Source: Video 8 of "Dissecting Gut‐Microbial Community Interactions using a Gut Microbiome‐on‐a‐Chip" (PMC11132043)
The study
The authors grow human Caco-2 intestinal cells under fluid flow in a microfluidic chip to form a 3D epithelium (µGut), add live gut bacteria, and image bacteria and epithelium in place at high magnification.

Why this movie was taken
It belongs to the part where the probiotic Lactobacillus rhamnosus GG (LGG) is added alone to the µGut: 5 h without flow, then 21 h with flow. The protocol uses a fluorescent Gram stain (CF594 wheat germ agglutinin, WGA, plus DAPI) and then fixation. WGA also stains mucin on the epithelial cells, giving a high background. One greyscale panel, labelled XY; scale bar 15 µm. Which dye is shown is not stated. It is probably a spinning-disk confocal Z-series (the methods give 1 µm steps), so successive frames would be depth, not time; this and the scan direction are not stated. No clock is printed.

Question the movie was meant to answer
Where are the bacteria relative to the epithelium at different depths, how are they arranged, and what does the epithelium look like?

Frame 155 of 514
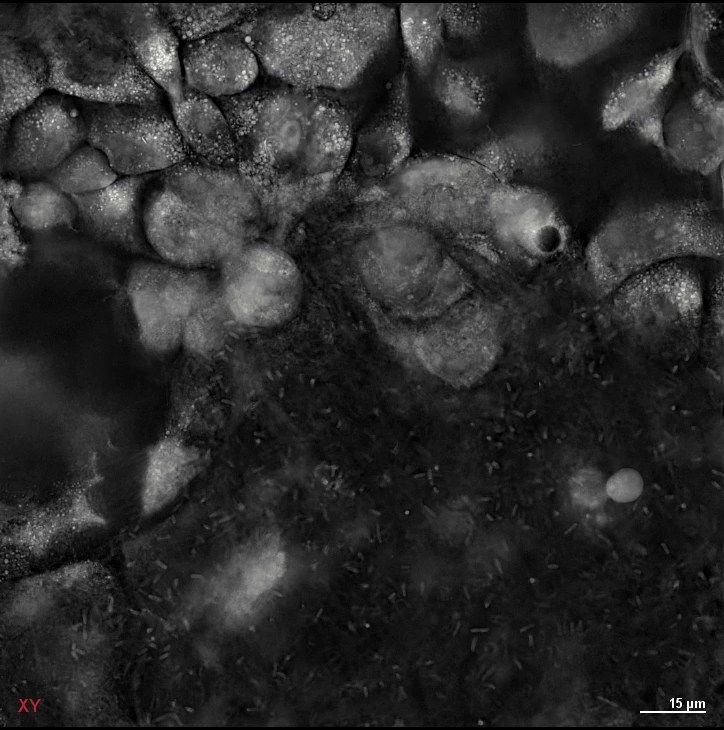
The system is a gut surface rebuilt on a chip: human Caco-2 cells, which under flow polarise and fold into a 3D epithelium, facing a space that holds rod-shaped gut bacteria. The movie's own title, 'Real-time live imaging of the live µGut-bacteria interface', points to living material, not a fixed Gram-stained chip, and names neither the species nor a dye. Lactobacillus rhamnosus GG (LGG) is one candidate, and it binds mucus through the SpaC protein on its pili (PMC5038030), but another movie of the paper carries the LGG title. The question here is where the bacteria sit and which of them the epithelium holds.

At this level the epithelium is uneven. Closely apposed cells, roughly 10–25 µm across, give way to rounded, bulging cells and then to a broad cell-poor space. The cells' many bright granules may be vesicles, though the source of contrast is unknown. One cell holds a large dark vacuole, and a smooth sphere about 8 µm wide may be a shed cell, a bleb or a fragment.

Rods mostly about 2–3.5 µm long populate that space singly or in small groups, without shared orientation or a dense biofilm. Some lie against the rounded cells. Faint fibrous material among them may be mucus, but this plane alone cannot distinguish lumen from a gap beneath the epithelium, or adhesion from proximity.

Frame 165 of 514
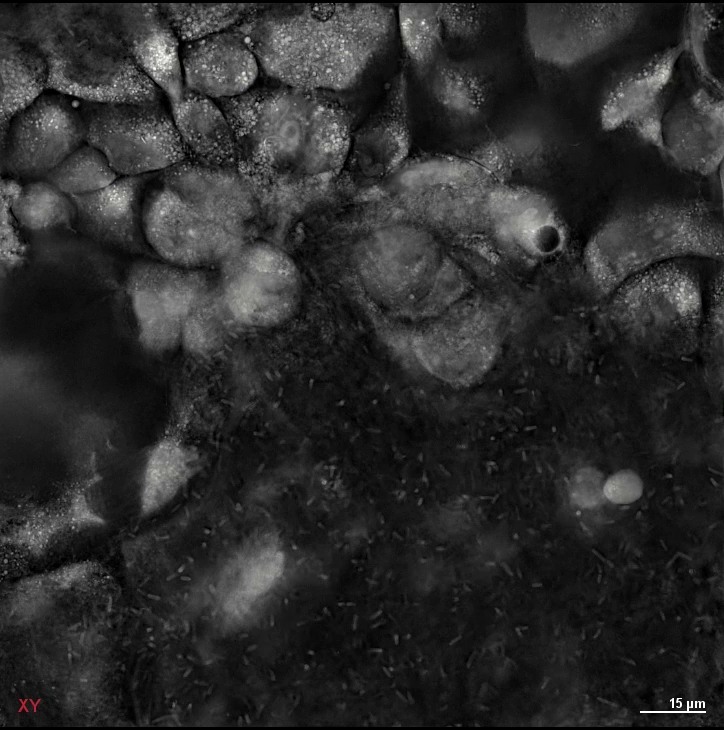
Most bacteria in the open space appear to be unattached and moving. The scene holds unchanged until one new picture appears, and only about one in ten bright rods in the middle of the space is then found at its old place, whereas almost all granules in the epithelial cells are. Those granules are no bigger than a rod, so a focus step small enough to keep them should have kept most rods too. Because each picture is held for about ten frames, drift between exposures would look just as sudden. Diffusion or a slow residual current would explain it; neither LGG nor the Bacteroides used in the paper's other movies is known to swim, so active motility is unlikely.

The focus probably moves a little as well: the rounded cell's edge softens slightly, while the vacuole persists.

Not all rods behave alike. A compact cluster of rods in the space stays at its site and about half of its bright points can still be matched, so something, perhaps mucus, each other or a cell surface below, holds it. A few other rods lie side by side, perhaps siblings after division.

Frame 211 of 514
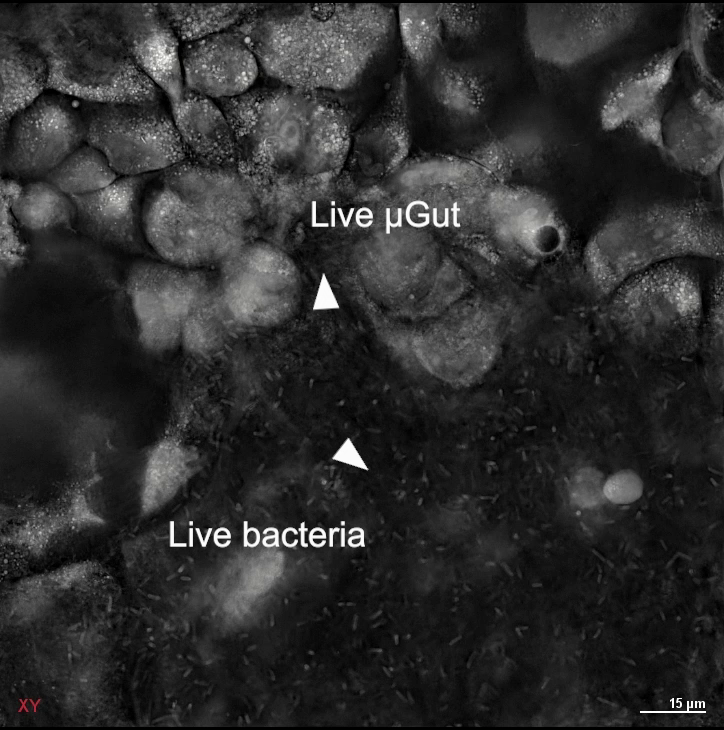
Neither epithelium nor bacteria visibly changes here: every cell, granule and rod keeps its place. The picture is held still while the authors add labels, so this stillness says nothing about motility or survival.

The labels do settle what the two partners are. The cells are the µGut, and the rods in the cell-poor space are bacteria, though no species is named. The authors call both 'live', in keeping with the movie's title, so a live specimen is the natural reading. The cells' defined outlines and retained granules fit an intact epithelium, but no viability signal is identified.

In a live specimen the earlier exchange of rods is expected for bacteria that are loose in fluid: unattached rods are jostled or carried while anchored cells stay put. The rounded cell's softened edge still suggests that a small focus step went with it.

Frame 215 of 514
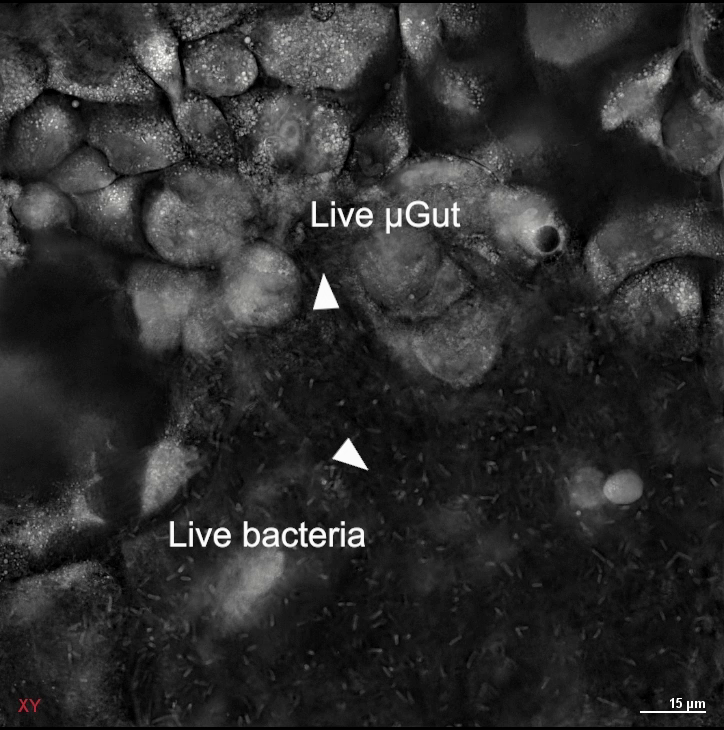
Neither the µGut nor the bacteria change here: the same cells, granules and rods stay in place while the labelled picture is held, so this interval says nothing new about motility, viability or depth.

The held plane does show that the bacteria are unevenly distributed. Rods crowd the flank of a granular, wedge-shaped cell and overlap part of a neighbouring cell's edge. A few also lie inside the narrow dark cleft along that flank, including two or three at its inner end, so the bacteria can enter the cleft. Few or none are visible in the dark, hazy space on the wedge-shaped cell's other side. That cell may border a compartment the bacteria have not reached, such as a fold or a cavity closed off by epithelium. Alternatively, the dark space may be weakly stained cell body or tissue out of focus, so this plane alone cannot show that the epithelium is acting as a barrier.

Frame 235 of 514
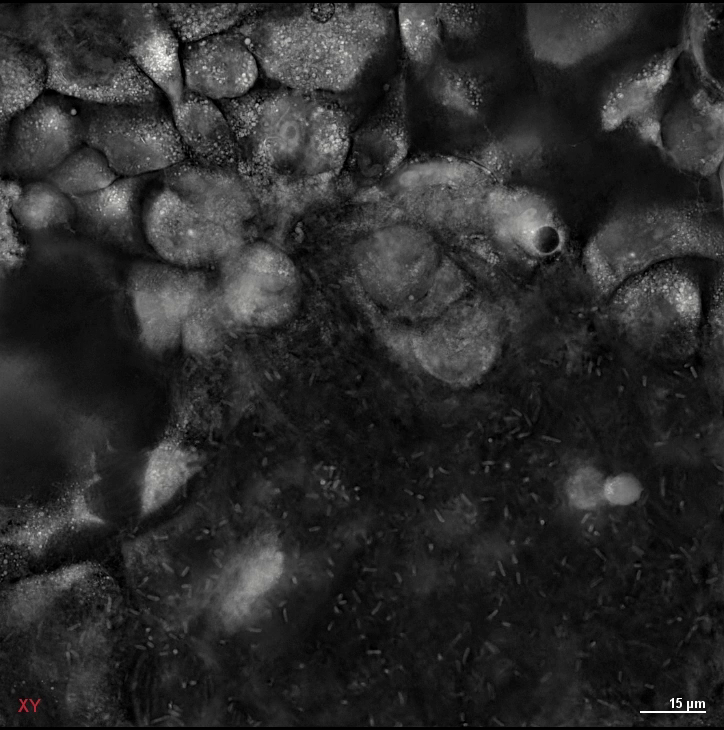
The bacteria again split into a loose majority and a held minority around a stable epithelium. When the held picture gives way, only about one in seven bright rods in the middle of the space stays at its place, while the µGut's granules nearly all do. The exceptions are informative: the compact cluster keeps its site, with well over a third of its bright points matched, and a close pair below the rounded cells also stays. Since these rods are as thin as the others, a focus step alone cannot explain why they stay and the others go. Fluid motion that spares the held ones explains it better; mucus, mutual adhesion or a cell surface could be what holds them.

A small change of focus probably accompanies this. The smooth sphere's outline shrinks slightly while the rounded body beside it becomes more distinct, as expected when the focus moves through two neighbours at different heights, although a living pair could also have shifted or rolled. The cluster suggests local division or co-aggregation, but no division is visible, and persistence alone does not show adhesion to cells.

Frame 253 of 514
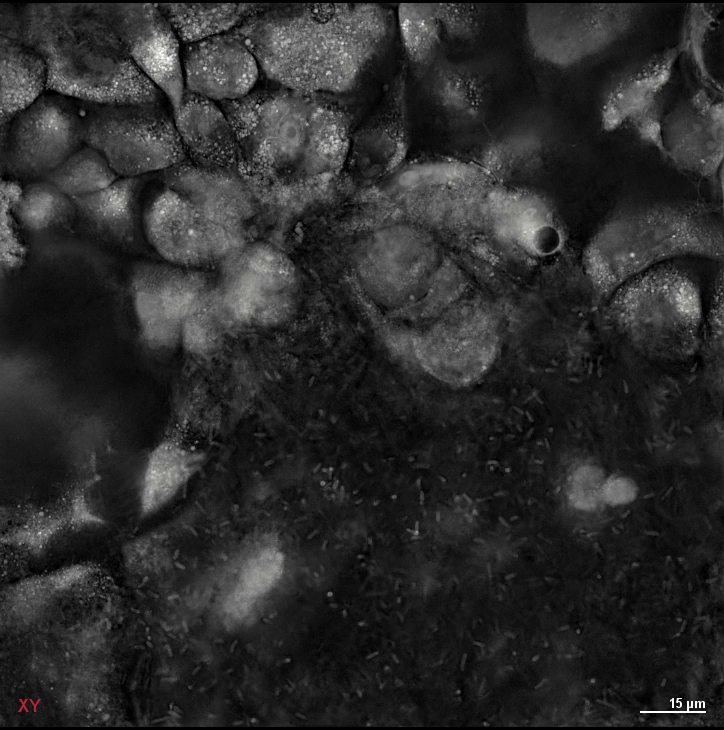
The loose bacteria rearrange again in one abrupt step, with the µGut fixed in place around them: only about one in eight bright rods in the middle of the space is matched, while the compact cluster and the close pair below the rounded cells survive a second step. That makes these likelier to be held, perhaps by mucus or each other, though this does not show attachment to epithelium. Two rods at the inner end of the cleft beside the wedge-shaped cell also stay, so narrow places seem to hold bacteria as well.

The focus probably keeps moving in one direction: the smooth sphere narrows and dims, its neighbour becomes clearer, and the bulging cell's edge softens further. The hazy space beyond the wedge-shaped cell still shows no clear rods.

A bright speck in the dark gap among tightly packed cells supports the live reading. It shifts about 2 µm in this step while the granules around it stay put, as a loose particle in fluid would.

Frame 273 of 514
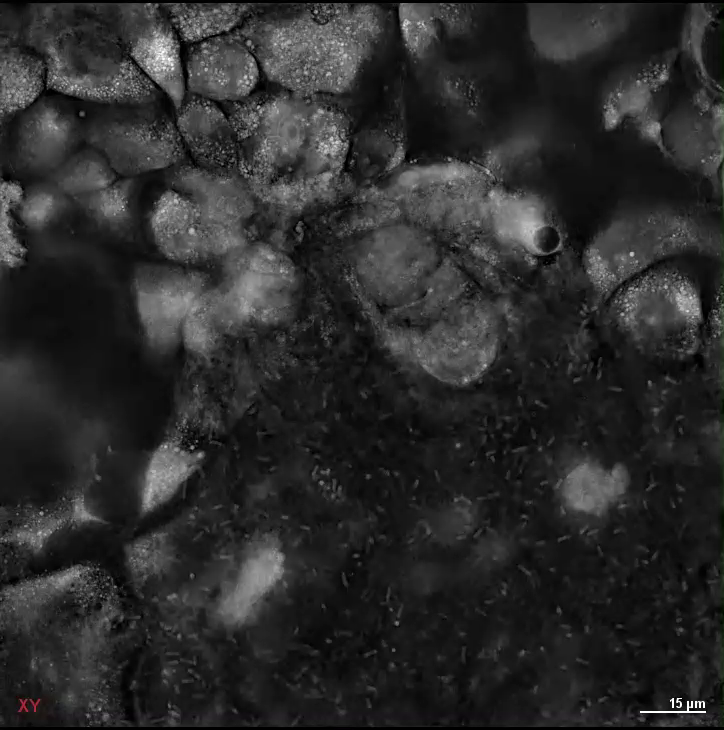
The loose bacteria rearrange twice here, in two abrupt steps with little change between them, and fewer than one in ten bright rods in the middle of the space is matched across either. About half of the compact cluster's bright points stay, so that group remains held while its neighbours come and go. In the cleft beside the wedge-shaped cell, which held a few rods a little earlier, only a faint rod remains at the inner end. A longer, thin bright line stays along the wedge-shaped cell's margin and may be a rod or a cell process.

The µGut keeps its layout. The smooth sphere roughly halves in width, to a knob on a textured body; together they are about 15 µm across. The sphere may therefore be a bleb or neighbour of a larger, partly detached cell rather than a free fragment. So rapid a loss of width, while granules in nearby cells barely change, makes live bleb retraction a real alternative to a focus change. In other epithelia, stressed or shedding cells often bleb. The elongated body lying among the bacteria also sharpens, consistent with another rounded or shed cell.

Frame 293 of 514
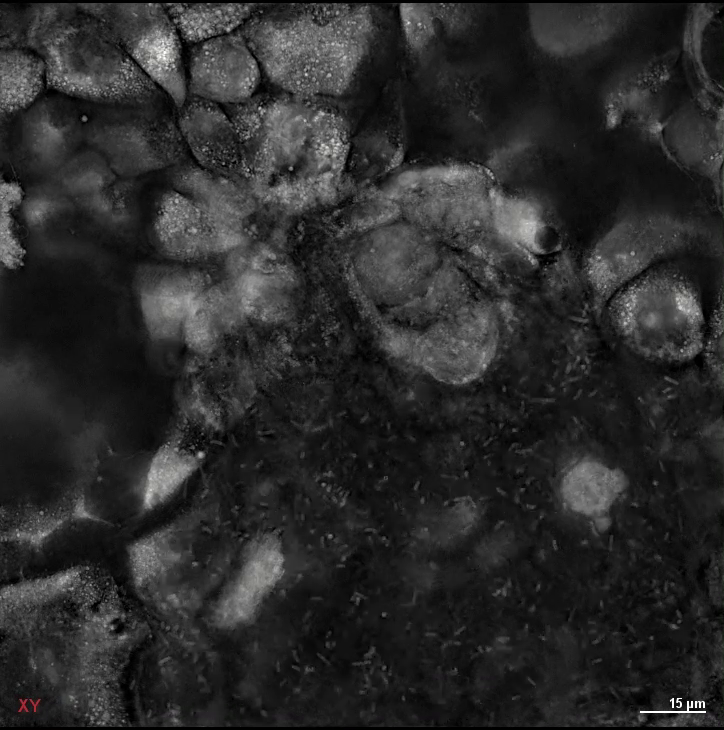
The µGut is now sectioned at levels that show more of its cell bodies, with loose bacteria still filling the space beside them. Over three abrupt steps only about one to two in ten bright rods in the middle of the space stay in place, while the epithelial layout holds. The rounded cell near the vacuolated one gains a complete outline, about 20 µm across, with granules ringing a dimmer centre that is probably its nucleus. The vacuole narrows and blurs, as if the plane is nearing its end. Rods lie close to the rounded cell's lower border, but contact remains unproven.

A granular meshwork also becomes clearer between the epithelium and the rounded pair. It could be mucus, cell debris or an obliquely cut apical surface.

The bright speck noted earlier behaves as a loose particle: it stays in focus through all three steps but wanders by up to about 1.7 µm at a time, reversing direction, while nearby granules hold position. Free motion of something about as thick as a rod shows that the fluid here is not fixed, and fits a depth series through live tissue.

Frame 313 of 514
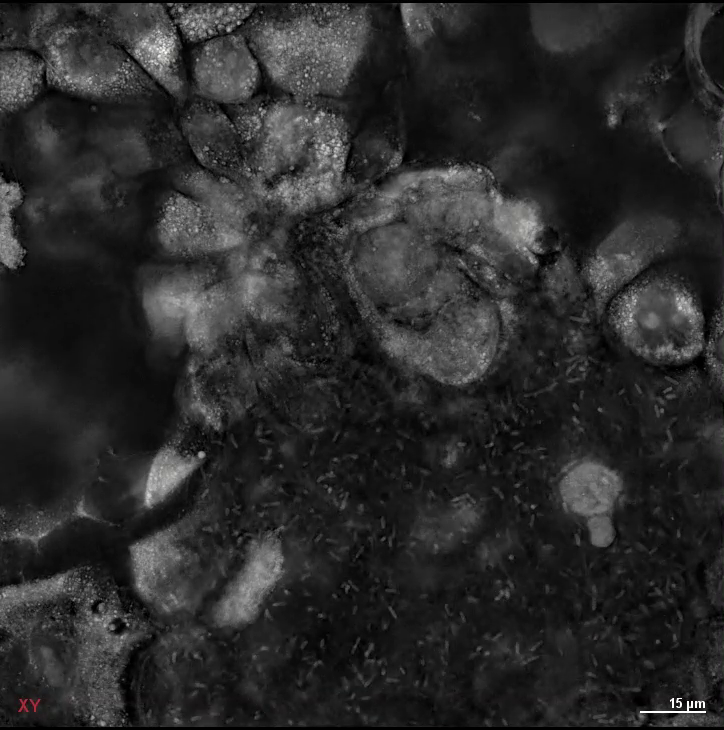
The µGut's rounded cell now looks cut near the middle of its nucleus: the dimmer centre inside its ring of granules holds two bright bodies, probably nucleoli. This favours a structurally intact cell, though not necessarily a live one. It also argues against surface WGA or DNA-bound DAPI as the main contrast, since neither would be expected to highlight nucleoli.

Two abrupt steps separate otherwise steady views. Only about one in seven bright rods in the middle of the space stays in place through each, while the epithelium keeps its layout, so most of the bacteria remain loose, still without a dense biofilm or shared orientation. The neighbouring vacuole closes to a small irregular remnant, consistent with the plane reaching its end.

Beside the textured body, a small bud about 3 µm wide becomes a smooth lobe about 6 µm wide at the first step. Doubling in a single step, while nearby nuclei and granules barely change, suits a live bleb swelling at least as well as a bleb cut more fully. The wandering speck dims and shifts again, as a loose particle leaving focus would.

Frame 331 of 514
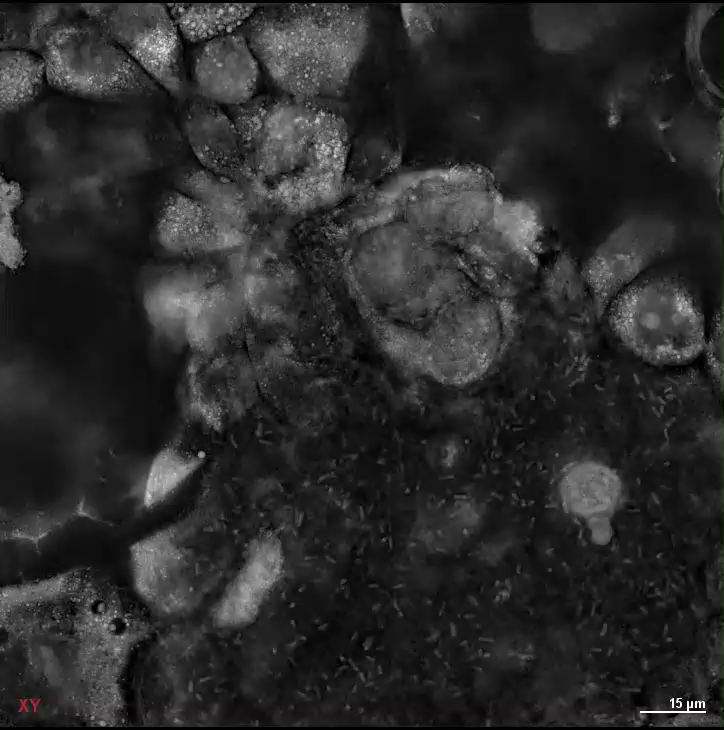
Most bacteria in the open space are still loose beside a stationary µGut. One abrupt step partway through the interval leaves only about one in seven bright rods in the middle of the space in place, and the rest are scattered in many orientations. None is clearly visible in the middle of the cleft beside the wedge-shaped cell.

The rounded cell still fits a section through its nucleus: one presumed nucleolus is now better defined and the other dimmer, as expected if they lie at different heights. The neighbouring vacuole's remnant has nearly gone. Softer granules elsewhere at the end partly reflect lost image detail, not secretion or vesicle loss.

The smooth lobe on the textured body shrinks from about 6 to 5 µm, leaving a stepped knob. This body's protrusions have now shrunk, enlarged and shrunk again within a few small steps. That pattern fits a detached cell that is blebbing, with lobes extending and retracting between exposures, although blebs stacked at different depths remain possible.

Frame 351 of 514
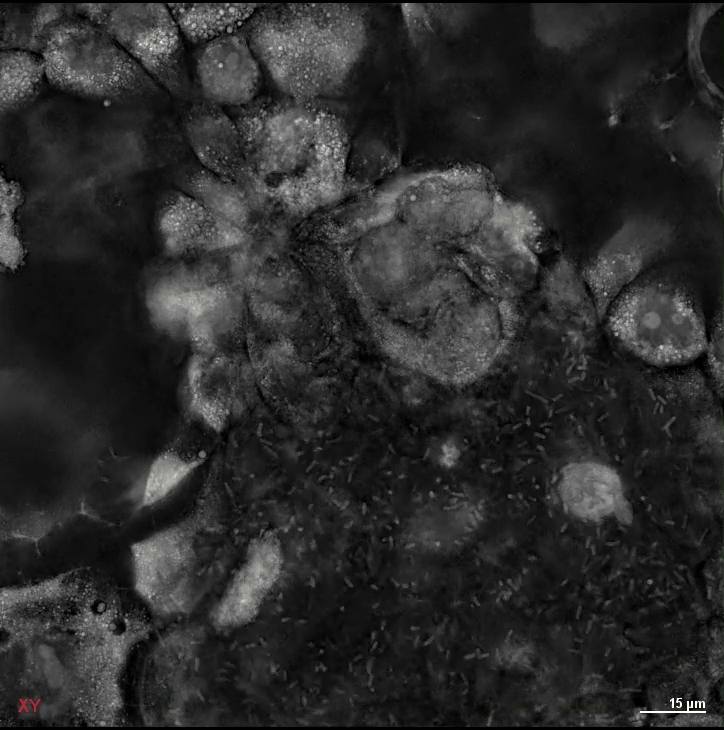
The loose bacteria rearrange in three abrupt steps beside a stationary µGut, with only about one in six bright rods in the middle of the space held at each. In contrast, the rods and bright points just below the rounded cell now mostly keep their places, so bacteria next to a cell seem less free than those in the open. The space holds scattered rods and a few angled or side-by-side pairs, but no dense biofilm, and the cleft beside the wedge-shaped cell shows no clear rods.

The rounded cell keeps its granular rim while one presumed nucleolus enlarges to about 4 µm and the other shrinks, as expected when the plane passes through a nucleus. A neighbouring epithelial cell elsewhere also shows bright spots in its dimmer interior, so nuclear detail is not peculiar to one cell.

On the textured body, the knob shrinks, then a lobe replaces it about 6 µm further round the edge. Separate blebs coming and going fit this, although blebs at different depths, or a rolling body, remain possible. A bright particle also comes into sharp focus in the gap where the wandering speck had faded, probably the same one. A hazy patch among the bacteria may be another shed cell or debris.

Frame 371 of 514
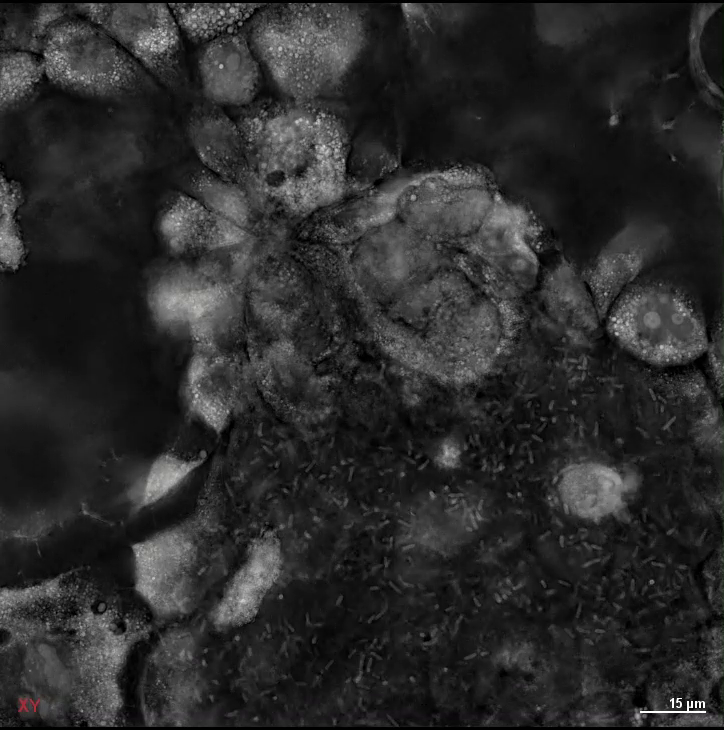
The bacteria close to cells are held while those in the open stay loose, and this interval shows it side by side. Across two abrupt steps only about one in five bright rods in the middle of the space stays in place. The angled group just below the rounded cell keeps about nine in ten of its bright points, although some of these may be cell granules. Those rods may be held by surface mucus or by the cell itself. Contact is still unproven, and the cleft beside the wedge-shaped cell shows no clear rods.

The rounded cell keeps both presumed nucleoli, so the section remains within its nucleus. Nearby, the large folded mass loses its crisp lower border while a slender neighbouring cell becomes better outlined, as expected if cells in this 3D epithelium lie at different heights.

On the textured body, a hazy lobe appears while the earlier one is still present; the earlier lobe then shrinks. Their coexistence favours separate blebs over one body rolling, and lobes that come and go this quickly suit live bleb extension and retraction.

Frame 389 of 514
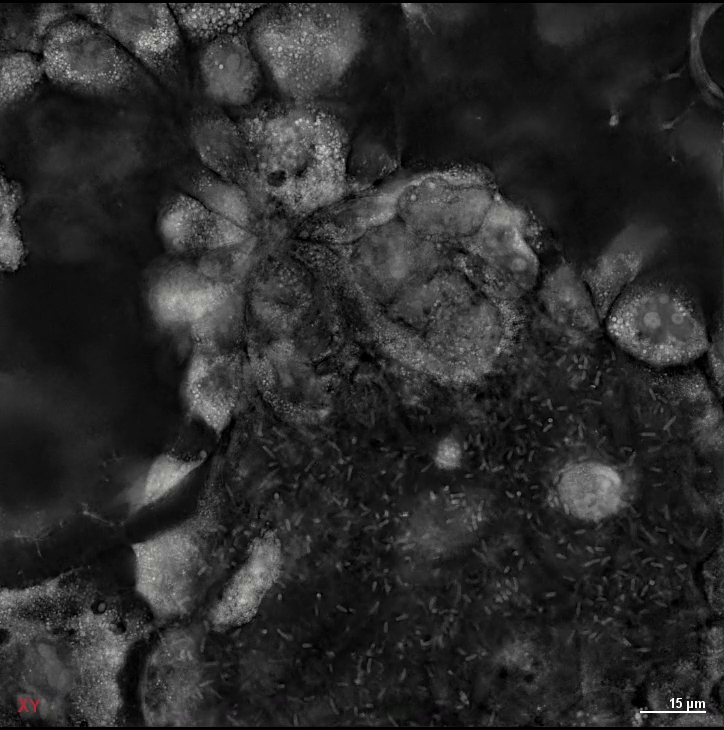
The open space beside the stationary µGut still holds mostly loose bacteria: in a single abrupt step about a quarter of the bright rods in its middle stay in place, with the view steady before and after. Over a hazy patch farther along, nearly three quarters of the bright points stay, so a surface there may already be holding some rods. The rest lie in mixed orientations. Several look short or dot-like, as rods standing nearly on end would, and the cleft beside the wedge-shaped cell shows no clear rods.

The same step resolves more of the epithelium. Beside the folded mass, cell borders sharpen and several tapered cells seem to converge on a shared centre. Caco-2 cells in other 3D cultures can gather around a common apical point, but no lumen or polarity marker confirms that here. A granule-lined edge also appears where this group meets the bacteria.

The textured body loses its side lobes together and becomes a smooth oval about 14 µm across, as live bleb retraction or a focus step could produce. The smaller hazy patch among the rods, noted earlier, is now a granular body about 6 µm wide, probably a shed fragment.

